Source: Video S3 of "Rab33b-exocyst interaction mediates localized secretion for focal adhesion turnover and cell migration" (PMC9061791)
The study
The authors study Rab proteins, regulators of membrane traffic inside cells, in the migration of cultured human U2OS osteosarcoma cells. They follow up Rab33b, previously described at the Golgi apparatus, using knockdown, live imaging and a search for binding partners.

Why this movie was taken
It looks at Rab33b and focal adhesions together in live cells close to the glass. The U2OS cells transiently express GFP-Rab33b and RFP-tagged vinculin, a marker of focal adhesions; no knockdown is stated for this movie. Imaging is by TIRF, penetration depth 90 nm, so only signal near the cell's lower surface is seen. Three panels show the same field: left, merge (Rab33b green, vinculin red); middle, GFP-Rab33b alone; right, vinculin-RFP alone. The single-channel panels are inverted grey, so darker means more signal. One frame every 30 s; the printed clock (min:s) runs from 00:00 to 59:30. No scale bar is visible in the frames supplied.

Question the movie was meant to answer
How are Rab33b and focal adhesions arranged relative to each other and to the cell edge, and does this change over time?

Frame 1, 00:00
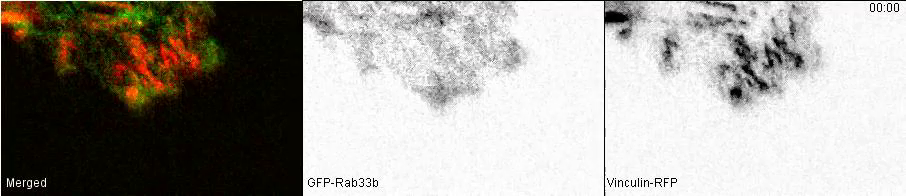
A U2OS cell grips the glass through focal adhesions, integrin clusters that vinculin helps couple to actin. In migrating cells generally, actin pushes the edge forward, new adhesions form just behind it, some mature under myosin tension into elongated plaques, and older ones disassemble, with membrane traffic delivering and recycling integrins and other cargo. Rab33b, a GTPase that switches between a membrane-bound GTP form and an inactive GDP form, is best known at the Golgi, so the movie asks whether it also works near adhesions and the edge. TIRF restricts the view to the ventral membrane and the cytoplasm just above it.

At the start, one part of the cell faces open, cell-free glass. Vinculin marks many elongated, roughly parallel plaques packed close to this margin, suggesting adhesions already under tension. GFP-Rab33b is present at this ventral surface as a fine, grainy haze, strongest at two corners of the margin, where it extends slightly beyond the vinculin plaques toward the bare glass. Over the plaques the haze averages about 20% stronger than just beside them, too little to trace their streaks sharply. The corners could mean Rab33b-bearing membrane gathers at the edge, but closer contact with the glass or locally more cytoplasm could raise the signal at both corners and plaques. One frame cannot show whether these corners are advancing.

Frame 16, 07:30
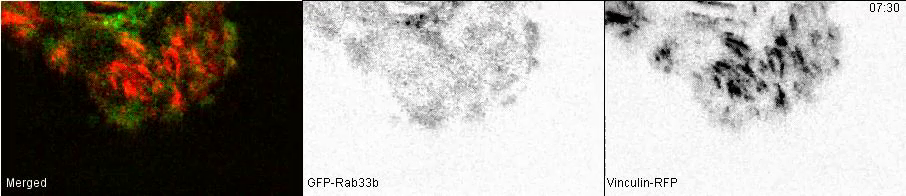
The cell is spreading onto the bare glass and anchoring the new ground. Both corners move outward, and the recessed margin between them fills in, leaving a broader, rounder front. Actin polymerization probably drives this, though actin is unlabelled. In the former recess a new vinculin spot is evident by 04:00, just behind the edge, and by 07:30 it is an elongated plaque, consistent with adhesion maturation under tension. Most older plaques hold their place as the edge moves past them, while some thin or break up, so adhesions are remodelled rather than carried forward.

GFP-Rab33b stays concentrated at the advancing corners until about 04:00, then thins into small patches along the outer rim, largely beyond the mature plaques. Diffuse vinculin also fills these corners, so local cytoplasm or close contact may explain part of the signal. Farther inside, Rab33b puncta become prominent by 01:00 and persist, probably membrane carriers near the ventral surface; no delivery to adhesions is visible.

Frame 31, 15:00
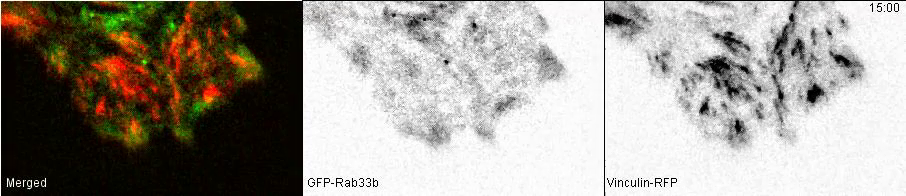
The cell now advances in separate lobes instead of one rounded front. The side lobe starts pushing out by 09:00 and keeps extending to 15:00, while two others point forward with a notch between them. Inside the side lobe, a small vinculin spot elongates along the direction of advance, consistent with a new adhesion maturing under actomyosin pull. Farther back, plaques align into a long, thin chain leading to the narrow forward lobe, perhaps along a shared actin bundle.

Rab33b is again strongest in the protruding lobes. In the side lobe, diffuse vinculin rises with it, so cytoplasm or closer contact could contribute. Between the side and forward lobes, a Rab33b patch is distinct by 11:00, when vinculin beside it is still small; by 12:30 a large plaque has formed there, only partly overlapping the patch. Diffuse vinculin is weak in this patch, making local Rab33b enrichment more likely. The order fits membrane arriving near a growing adhesion, but does not show that Rab33b builds it.

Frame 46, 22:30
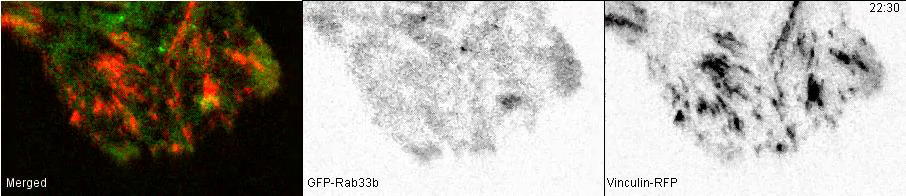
The cell spreads into the gaps between its lobes and restores a broader, continuous front. The side lobe lengthens and fans out, with most of its widening after 17:30. Inside it, the existing plaque holds its place while a second vinculin streak forms ahead of it by 19:00, in line with it, as if new adhesions were being added along one actin-guided track. Small adhesions also appear behind the refilled margin, and a compact one builds on the opposite flank by 21:00–22:30.

Rab33b briefly floods the base of the narrow forward lobe, beside the notch: its signal there about doubles by 16:00–18:00 while vinculin hardly changes, so closer contact alone is a weaker explanation. It fades by 19:30, leaving only a thin rim at the forward lobes. In the side lobe Rab33b broadens and diffuse vinculin again rises with it. The patch at the large plaque weakens around 19:00–20:00, then returns by 21:30–22:30 as a compact patch overlapping the plaque's outer end, although the cell edge has moved well beyond. This favours association with the adhesion rather than the edge alone, perhaps through renewed membrane arrival, though closer contact remains possible.

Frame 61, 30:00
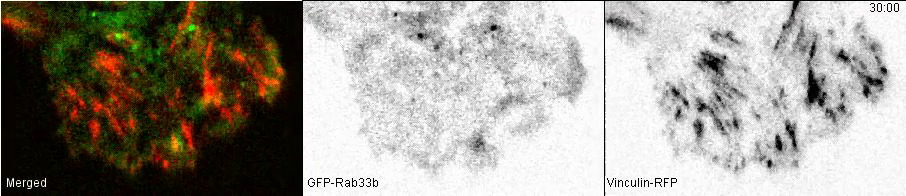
The cell is turning newly covered ground into a firmer foothold. In the side lobe, small vinculin spots gather near the tip from about 25:00 and become bold plaques by 27:30. Behind them, the older outer streak breaks up by 29:00–30:00 and its inner partner shrinks, so the lobe's grip shifts forward through adhesion turnover, not sliding. Rab33b there narrows toward the rim as diffuse vinculin also fades, consistent with a thinning local pool of cytoplasm or loosening close contact.

Beyond the large plaque, small adhesions appear and the margin fills in, while the plaque itself persists. Its Rab33b patch spreads into a band and fluctuates without disappearing. A second Rab33b patch, at the forward margin by 24:00 beside existing adhesions, is compact and overlaps vinculin plaques at 30:00, with the edge now beyond it. This second site strengthens the case for adhesion-associated Rab33b, perhaps on membrane held or repeatedly delivered there, but no delivery is resolved.

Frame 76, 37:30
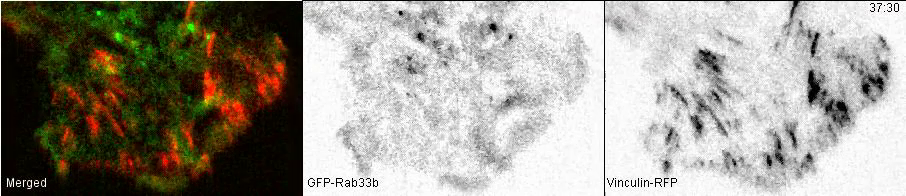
The cell pushes out from the flank opposite the side lobe and along the forward margin, whose leading edge nears the limit of the field by 36:00, then anchors behind these edges. The flank protrusion emerges around 34:00 and fills with Rab33b and diffuse vinculin by 36:00. By 37:30 Rab33b has faded there and small vinculin streaks are visible, so early signal may again be local cytoplasm or close contact. A row of short plaques strengthens behind the forward rim. Adhesions beside the large plaque thicken into a cluster, probably as new actin attachments come under tension, while the large plaque itself begins to shrink.

A bright Rab33b punctum appears inward of the second patch at 30:30, breaks into a faint trail at 31:00, and a bright punctum sits at the edge of the patch's plaque at 32:00. This could be one carrier reaching an adhesion, but at 30 s per frame the spots cannot be linked. The patch itself lies largely between two vinculin streaks, which thin by 37:30; it extends outward around 36:00 as small adhesions appear ahead. Rab33b also persists at the large plaque's outer end, mostly beside its core. These brightest patches sit beside adhesions, yet the fainter haze remains slightly stronger over most plaques than around them. Whether Rab33b supports turnover or marks close membrane remains open.

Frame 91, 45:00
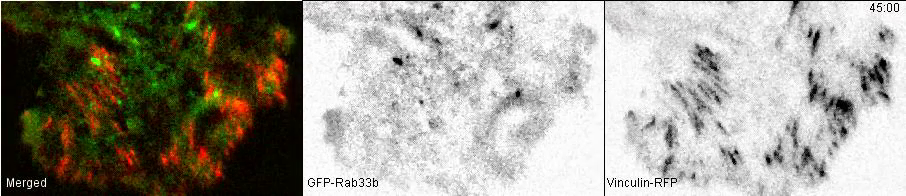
The cell keeps pushing out the flank opposite the side lobe and its forward margin, while behind these edges it trades old adhesions for new ones. The flank bulges by 40:00 and widens to 45:00, and Rab33b and diffuse vinculin rise together in it, so local cytoplasm or close contact remains a sufficient explanation. A forward protrusion rich in Rab33b leaves the field around 38:00; its Rab33b drops by about half between 42:00 and 43:00 while diffuse vinculin there stays level, so the Rab33b change is not contact alone. Small plaques add up along the margin as the large, older plaque thins and shortens, suggesting that it is disassembling as newer sites take load.

At that plaque's outer end, a compact Rab33b spot flashes at 40:00, then settles from 42:00 and is still there at 45:00. A second bright punctum settles by 42:00–42:30 on the compact plaque at the inner end of the older, parallel plaques. Both may be carriers held near adhesions, though their arrival and any fusion are unresolved. The Rab33b band curves around a zone where Rab33b falls almost to the level of bare glass, and vinculin less so; this is probably membrane lifted from the glass, so contact geometry may shape the band. The Rab33b patch between the two streaks fades as plaques strengthen ahead.

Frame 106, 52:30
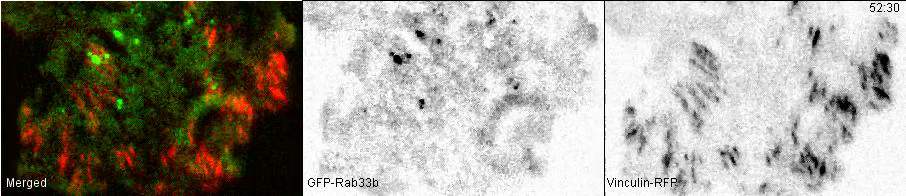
The cell now consolidates the flank and reworks its forward margin. On the flank, Rab33b and diffuse vinculin fade together as small vinculin plaques strengthen, repeating the switch from protrusion to anchorage, while the older parallel plaques thin and shorten, probably disassembling. At the front, one stretch of margin stalls while both neighbours advance, so a notch appears by 51:00 without clear retraction. Beside it, the next plaque cluster spreads outward, and by 52:30 a small protrusion rich in Rab33b but poor in vinculin extends past it, so Rab33b enrichment again precedes any clear plaque there.

Rab33b puncta gather around the shrinking older plaques: the one on the inner plaque becomes a cluster, and another appears beside the parallel plaques from 45:30 and is steady from 48:00. The compact spot at the large plaque dims only briefly around 51:00–51:30, recovers by 52:30 and shifts slightly inward, while the plaque under it loses well over half of its strongly labelled area. Such long residence on dissolving adhesions would fit carriers involved in turnover, but no cargo or fusion is resolved. The Rab33b band persists around the marker-poor zone, still consistent with contact geometry shaping it.

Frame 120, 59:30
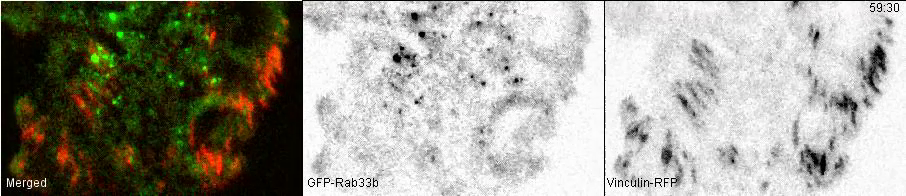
The cell keeps renewing its foothold while two old adhesions carrying resident Rab33b puncta dissolve. The large plaque is reduced to remnants by 59:30 and the compact inner plaque loses most of its vinculin, whereas plaques in the side lobe stay bold, so bleaching alone is an unlikely cause. The compact Rab33b spot and the inner cluster stay bright as vinculin beneath them fades, the spot drifting inward. This fits carriers helping disassembly, or carriers held there for another reason. The parallel plaques only thin slightly. Beyond the forward plaque cluster, where Rab33b entered a vinculin-poor protrusion, a small adhesion is evident by 57:00 and persists. A new corner at the flank repeats the order, filling with Rab33b by 54:00 and gaining an adhesion by 57:00. The forward notch fills in by 57:00.

Rab33b puncta roughly double across the interior after 55:00. They lie at adhesions more often than chance would place them, partly because of the two resident sites, but many lie elsewhere; these are probably carriers entering the TIRF layer, with destinations unresolved. The Rab33b band keeps its arc around the marker-poor zone. Overall, the strongest Rab33b patches occupy protrusions and ground beside adhesions, while a fainter haze is slightly stronger over plaques themselves. The movie does not show that Rab33b drives adhesion assembly or disassembly.

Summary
A migrating U2OS cell grips the glass through integrin adhesions, here marked by vinculin, and renews them as its edge advances. Over 59.5 minutes the cell spread across bare glass by alternating protrusion with anchorage. Separate lobes pushed out (by 15:00), gaps between them refilled (by 22:30), and the opposite flank protruded from about 34:00 to 45:00, while the frontmost edge left the field around 38:00. Vinculin spots appeared behind new edges and elongated into plaques, probably under actomyosin tension, while older plaques thinned or broke up in place. The large plaque formed by 12:30 was largest near 30:00 and only remnants were left by 59:30, so grip moved outward by turnover, not sliding.

Rab33b began as a grainy ventral haze, strongest at protruding corners, then filled successive lobes and faded as plaques strengthened there. It also formed longer-lived patches beside adhesions. Interior puncta, prominent by 01:00, increased from about 40:00, most steeply after 55:00. Two of them settled at older plaques around 42:00 and stayed to the end while those plaques dissolved. They are probably membrane carriers, but no delivery or fusion was resolved; one possible arrival (30:30–32:00) cannot be traced at 30 s per frame. In two of the study's faster movies (5 s per frame), Rab33b puncta touch adhesions within tens of seconds.

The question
The movie answers this partly. The brightest Rab33b patches lie beside and between vinculin plaques, but the fainter signal averages roughly 10–40% higher over plaques than just around them, so Rab33b is not excluded from plaque cores. Closer contact at adhesions could account for that excess. In other cells, post-Golgi carriers fuse very close to focal adhesions rather than on them (PMC6605799), which the patches resemble without proving fusion. Rab33b repeatedly enriches in local protrusions (00:00, 15:00, 45:00), though not along the whole margin. The arrangement changes: edge enrichment fades as adhesions mature, whereas patches beside adhesions can remain after the edge moves beyond them (22:30, 30:00). Rab33b preceded clear plaques near the large adhesion (10:00–12:30), at the forward margin (52:30–57:00) and at the flank corner (54:00–57:00), but three examples do not establish a rule. Diffuse vinculin often rose with Rab33b, so local cytoplasm or close contact may explain much of the edge signal, but not all: at the base of the forward lobe (16:00–18:00) Rab33b doubled while vinculin hardly changed. One cell without perturbation cannot show causation.

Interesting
1. A Rab33b band curves around a zone where Rab33b falls almost to the level of bare glass, and vinculin less so (45:00, 59:30). The zone may be membrane lifted from the glass, with Rab33b marking its closer border. I am fairly confident of the pattern, but not its cause. Imaging a membrane dye by TIRF alongside interference reflection would test contact geometry.

2. Rab33b puncta multiply late across the interior, and two stay for about 17 minutes at plaques that dissolve. Carriers could be accumulating because more arrive or fewer leave, could be helping disassembly, or the cell could be settling closer to the glass. The increase and the long stays are clear; their cause is uncertain. Faster TIRF with a Golgi or autophagosome marker, plus confocal stacks, could separate these.

3. In the side lobe, a second vinculin streak forms ahead of and in line with the first (19:00), then both shrink as tip plaques appear (25:00–30:00). A shared actin bundle may guide successive adhesions. I am moderately confident of the sequence, but actin is unlabelled; LifeAct imaging and mild myosin inhibition would test this.

